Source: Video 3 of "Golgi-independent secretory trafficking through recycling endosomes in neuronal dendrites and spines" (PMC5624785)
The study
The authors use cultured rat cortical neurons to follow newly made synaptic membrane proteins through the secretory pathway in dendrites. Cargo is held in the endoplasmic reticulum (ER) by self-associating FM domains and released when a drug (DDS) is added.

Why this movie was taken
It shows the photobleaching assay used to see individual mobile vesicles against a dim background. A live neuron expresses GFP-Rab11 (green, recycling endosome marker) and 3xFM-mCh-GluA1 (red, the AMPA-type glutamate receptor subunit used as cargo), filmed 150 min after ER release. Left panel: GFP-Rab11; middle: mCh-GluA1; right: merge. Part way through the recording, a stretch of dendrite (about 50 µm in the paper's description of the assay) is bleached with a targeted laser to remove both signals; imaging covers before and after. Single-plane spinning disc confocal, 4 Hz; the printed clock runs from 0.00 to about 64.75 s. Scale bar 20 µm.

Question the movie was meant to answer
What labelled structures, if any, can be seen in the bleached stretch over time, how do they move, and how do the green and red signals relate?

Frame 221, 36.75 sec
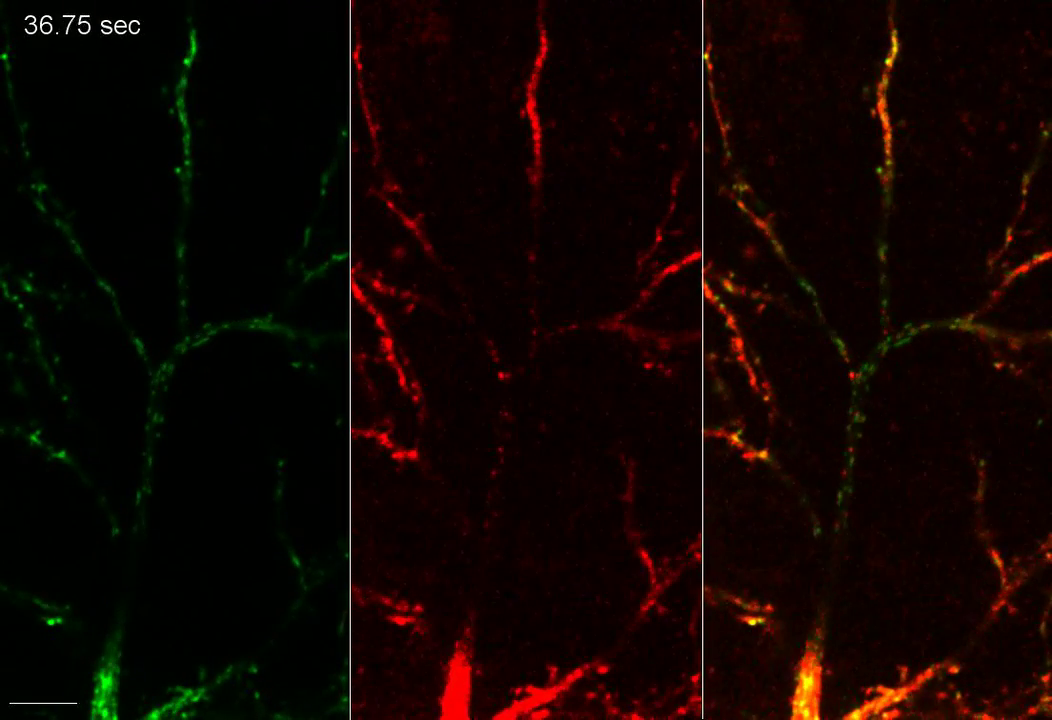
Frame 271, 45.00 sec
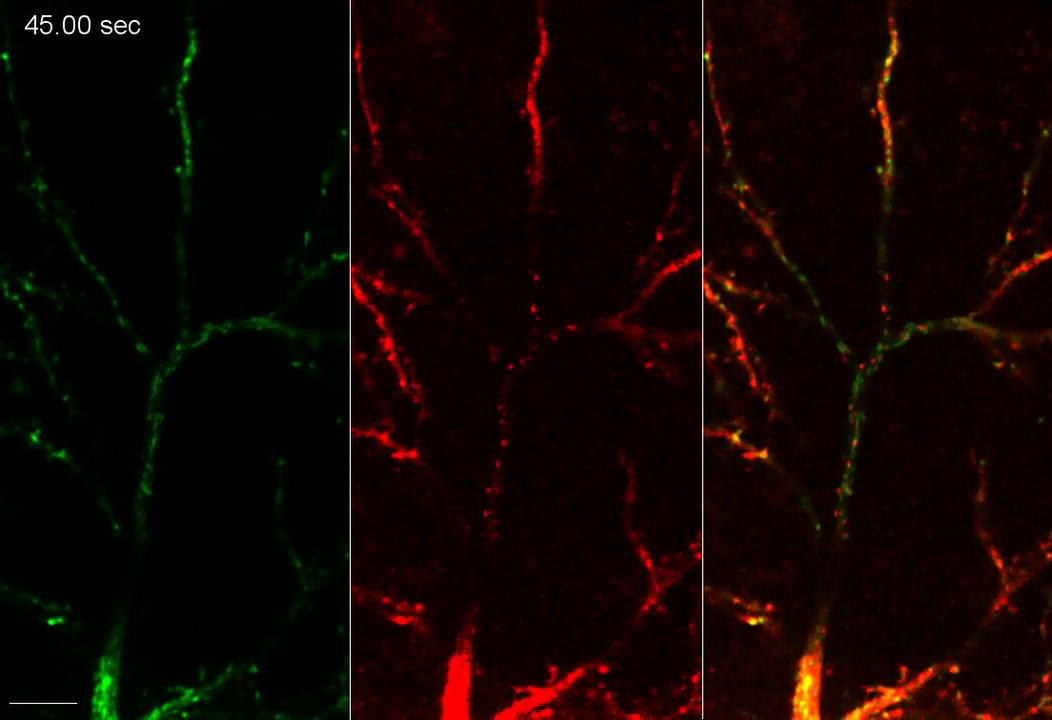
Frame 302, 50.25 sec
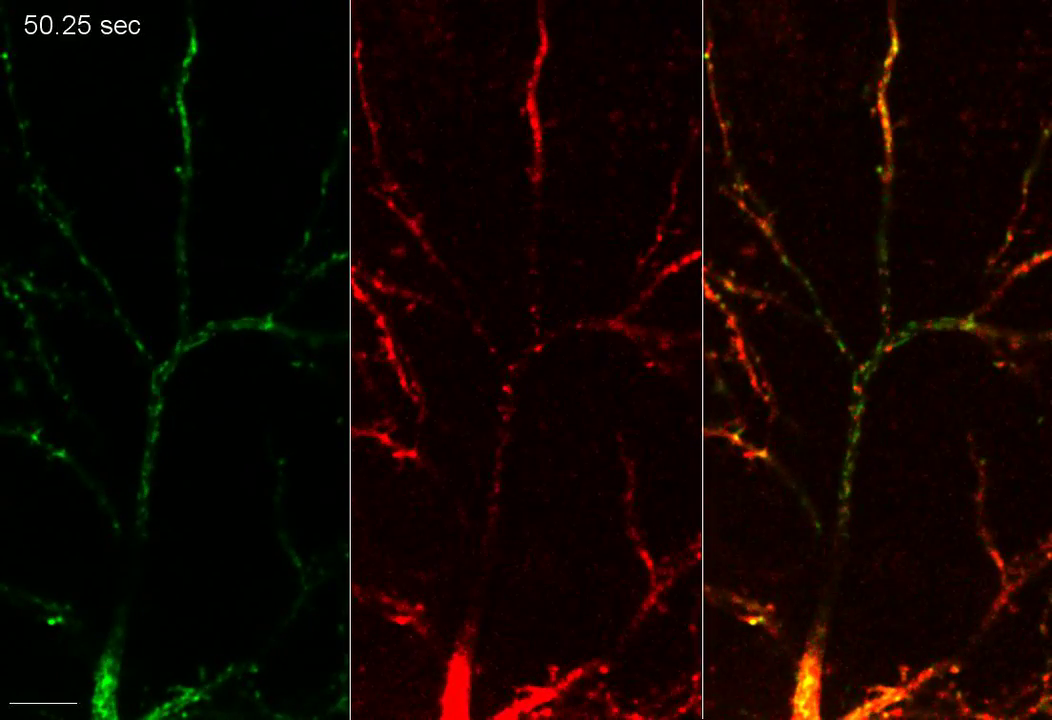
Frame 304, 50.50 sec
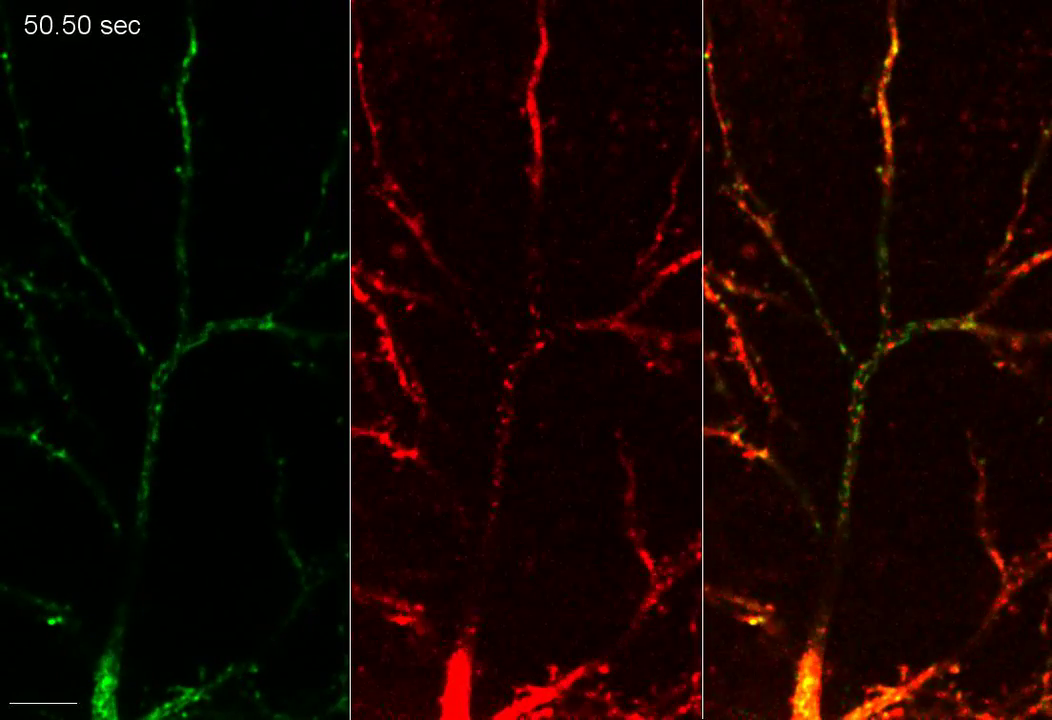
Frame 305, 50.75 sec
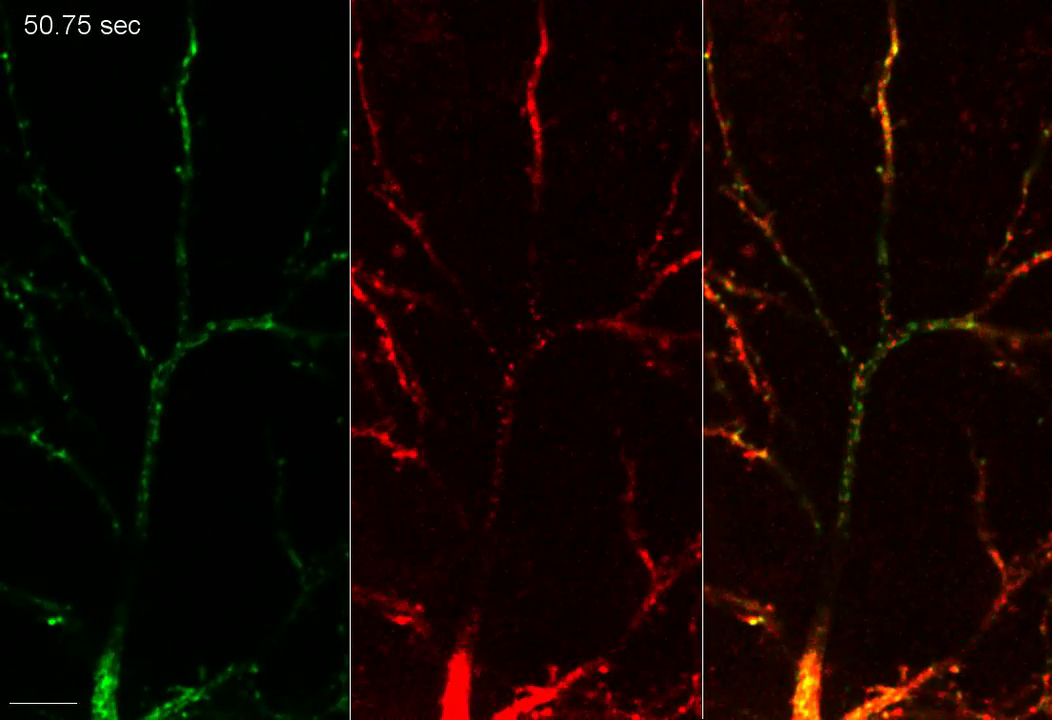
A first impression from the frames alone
One GluA1 carrier may gain Rab11 during a pause and then reverse direction. The notes follow a bright GluA1 carrier down the left branch (about 32.5-37 s) with little Rab11. It runs into the lower central branch, stops near 44 s, then returns to the junction and leaves along the right branch by about 57 s, now with Rab11 keeping pace. If it is one carrier, its Rab11 content changed during the pause. Inference: it could have fused with or docked onto a Rab11 endosome, or recruited Rab11 by identity conversion, and the new membrane identity could have changed its motor balance. Rab11-positive and Rab11-poor carriers would then be stages of one route, not two fixed classes. The weak point is identity: several GluA1 spots lie in the lower central branch around 44-49 s, so two carriers may have been joined into one track.

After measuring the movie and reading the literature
Receptor carrier reverses without measurable Rab11 gain
One bright receptor-carrying vesicle travels through three dendrite branches, pausing and turning back on the way, but its faint signal for the recycling marker Rab11 does not measurably change across that pause, so the suggested gain of a new identity is not seen in this one case.

The first reader proposed that a GluA1 carrier picked up Rab11 while paused and then reversed. The test that decides it, Rab11 on the tracked spot before and after the pause, came out against it (0 of 1 event). Identity could not be secured by photoactivation, and a wider count at pauses yielded only two usable events.

The carrier and its route are real. After removing duplicated frames, kymographs along each pair of branches show it. A bright GluA1 spot comes down the left branch at 32-36 s, creeps through the fork at about 37-38 s, climbs the middle branch, stops at 43.5-44.5 s, returns, turns near 49 s and leaves along the right branch. Median red peak brightness is 128-137 on every leg, and the dimmer resident and follower at the fork can be told apart. At 42-42.75 s it crosses an equally bright spot, so a swap is unlikely but not excluded.

Green and red are sampled about half a frame apart with a one-pixel offset, enough to mislead on a fast carrier. After correction, green moving with the spot was 5.5 before the pause and 4.7 after (difference -0.7, CI -4.3 to 2.9). During the pause, when alignment is easiest, green was not above control. A simulated step of 6 units would have been seen, one of 4 only marginally. Forty other tracks have a median of 4.3 and reach 16.4 by the same measure, so this carrier is ordinary in green and low only for its bright red. The right-branch leg looks greener mainly where the carrier slows beside a Rab11 spot at 52.5-54 s; without that window it is 4.3.

Results that cut the other way: only one leg beats time-shifted controls at 0.05; a gain at the fork is not excluded (3.0, CI -0.6 to 6.9); and of the two other pauses, one dim carrier rose from 2.3 to 6.3 without reversing (CI 0.6 to 7.2), the other was flat.

The source paper reports that about 60% of GluA1 vesicles carry Rab11 at this time, with reversals in its kymographs, and leaves entry into recycling endosomes open. Pausing and two-way GluA1 transport and dendritic endosome reversals are published; opposing motors alone can reverse vesicles (abstract). Video 4 gave no clear gain at a pause. Why this carrier reversed is untested. Whether Rab11-poor carriers become Rab11-positive in general remains open; this track gives no support.

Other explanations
(1) Rab11 gained during the 44 s pause and causing the reversal (first reader). For: the outward leg looks yellower; another carrier's pause had 2.3 to 6.3 (one of two pauses, no reversal, no correction for multiple looks). Against: -0.7 (CI -4.3 to 2.9) across the pause itself; the late green is local. About 0.04. 
(2) A modest gain earlier, at the fork (37-38 s). For: inbound 2.4 vs up 5.5; first five inbound frames about -2. Against: difference 3.0, CI -0.6 to 6.9, permutation p 0.21; fast leg, early frames picked after the fact. It would precede a change of branch, not the reversal. About 0.08. 
(3) Two carriers joined (swap at the fork or near 42.5 s). For: a resident at the fork, an equally bright oncoming spot. Against: smooth motion through, brightness kept, resident and follower separately seen. About 0.12; it too would remove the claim. 
(4) The faint green is red-to-green crosstalk. For: near-constant, about 5% of red. Against: no positive red/green relation over 40 tracks (-0.21), bright tracks range 1.7-9.2, and the Methods report a cross-excitation control. About 0.15; overlaps the best explanation and leaves the no-change result intact.

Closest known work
Nearest: PMC5624785 (opened), same assay and movie; population overlap of GluA1 with Rab11 and kymographs with reversals. Left over here: only the route of one carrier and a null result for Rab11 at its pause. 
PMC10118384 (opened, passages): released GluA1 in photobleached dendrites, IN and OUT motion at similar speeds, about 27% of time pausing in controls, mean about 1.6 um/s; same pauses and two-way motion, no Rab11 in the passages returned. 
PMC11326776 (opened, passages): endogenous GluA1 vesicles switch motion state; cites Hangen 2018 on calcium and pausing; no Rab11 gain in passages read. 
PMC5585371 (opened, passages): many dendritic Nsg1 endosomes reverse at least once; different cargo, largely outside Rab11 endosomes. 
PMC2808209 (opened, passages): GRASP-1 couples Rab4 to Rab11 domains in dendritic endosomes; Rab11 tubules only transiently overlap GRASP-1 endosomes; no pause/reversal question. 
PMC10662051 (abstract opening only): vesicles with purified opposing motors run, pause and reverse without regulators. 
Esteves da Silva 2015 and Hangen 2018 were not retrieved and not read.

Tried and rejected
A left-to-trunk route: rejected; the bright carrier turns toward the junction at 38-39 s and a dimmer follower enters the trunk side. A route straight along the right branch at 42 s: rejected; that is a second, dimmer spot that parks near (215,328). First Rab11 measure, without timing, offset or same-frame background, gave 15.6 (control 7.4) on the right branch against 4.1 (4.0) on the down leg; corrected it is 6.5 vs 4.7, and 4.3 without 52.5-54 s. Parts of the fast inbound leg were lost at first and re-seeded. A check stopped on an error after part of the panel-alignment check. Population test at pauses: run, but only 2 pauses qualified, 1 with a small rise and 1 flat, too few to judge. Not possible here: raw data, or photoactivation to secure identity. Speeds (11-16 px/s, 3.3-4.7 um/s by the printed bar) exceed the published mean, so absolute scale is treated with caution.

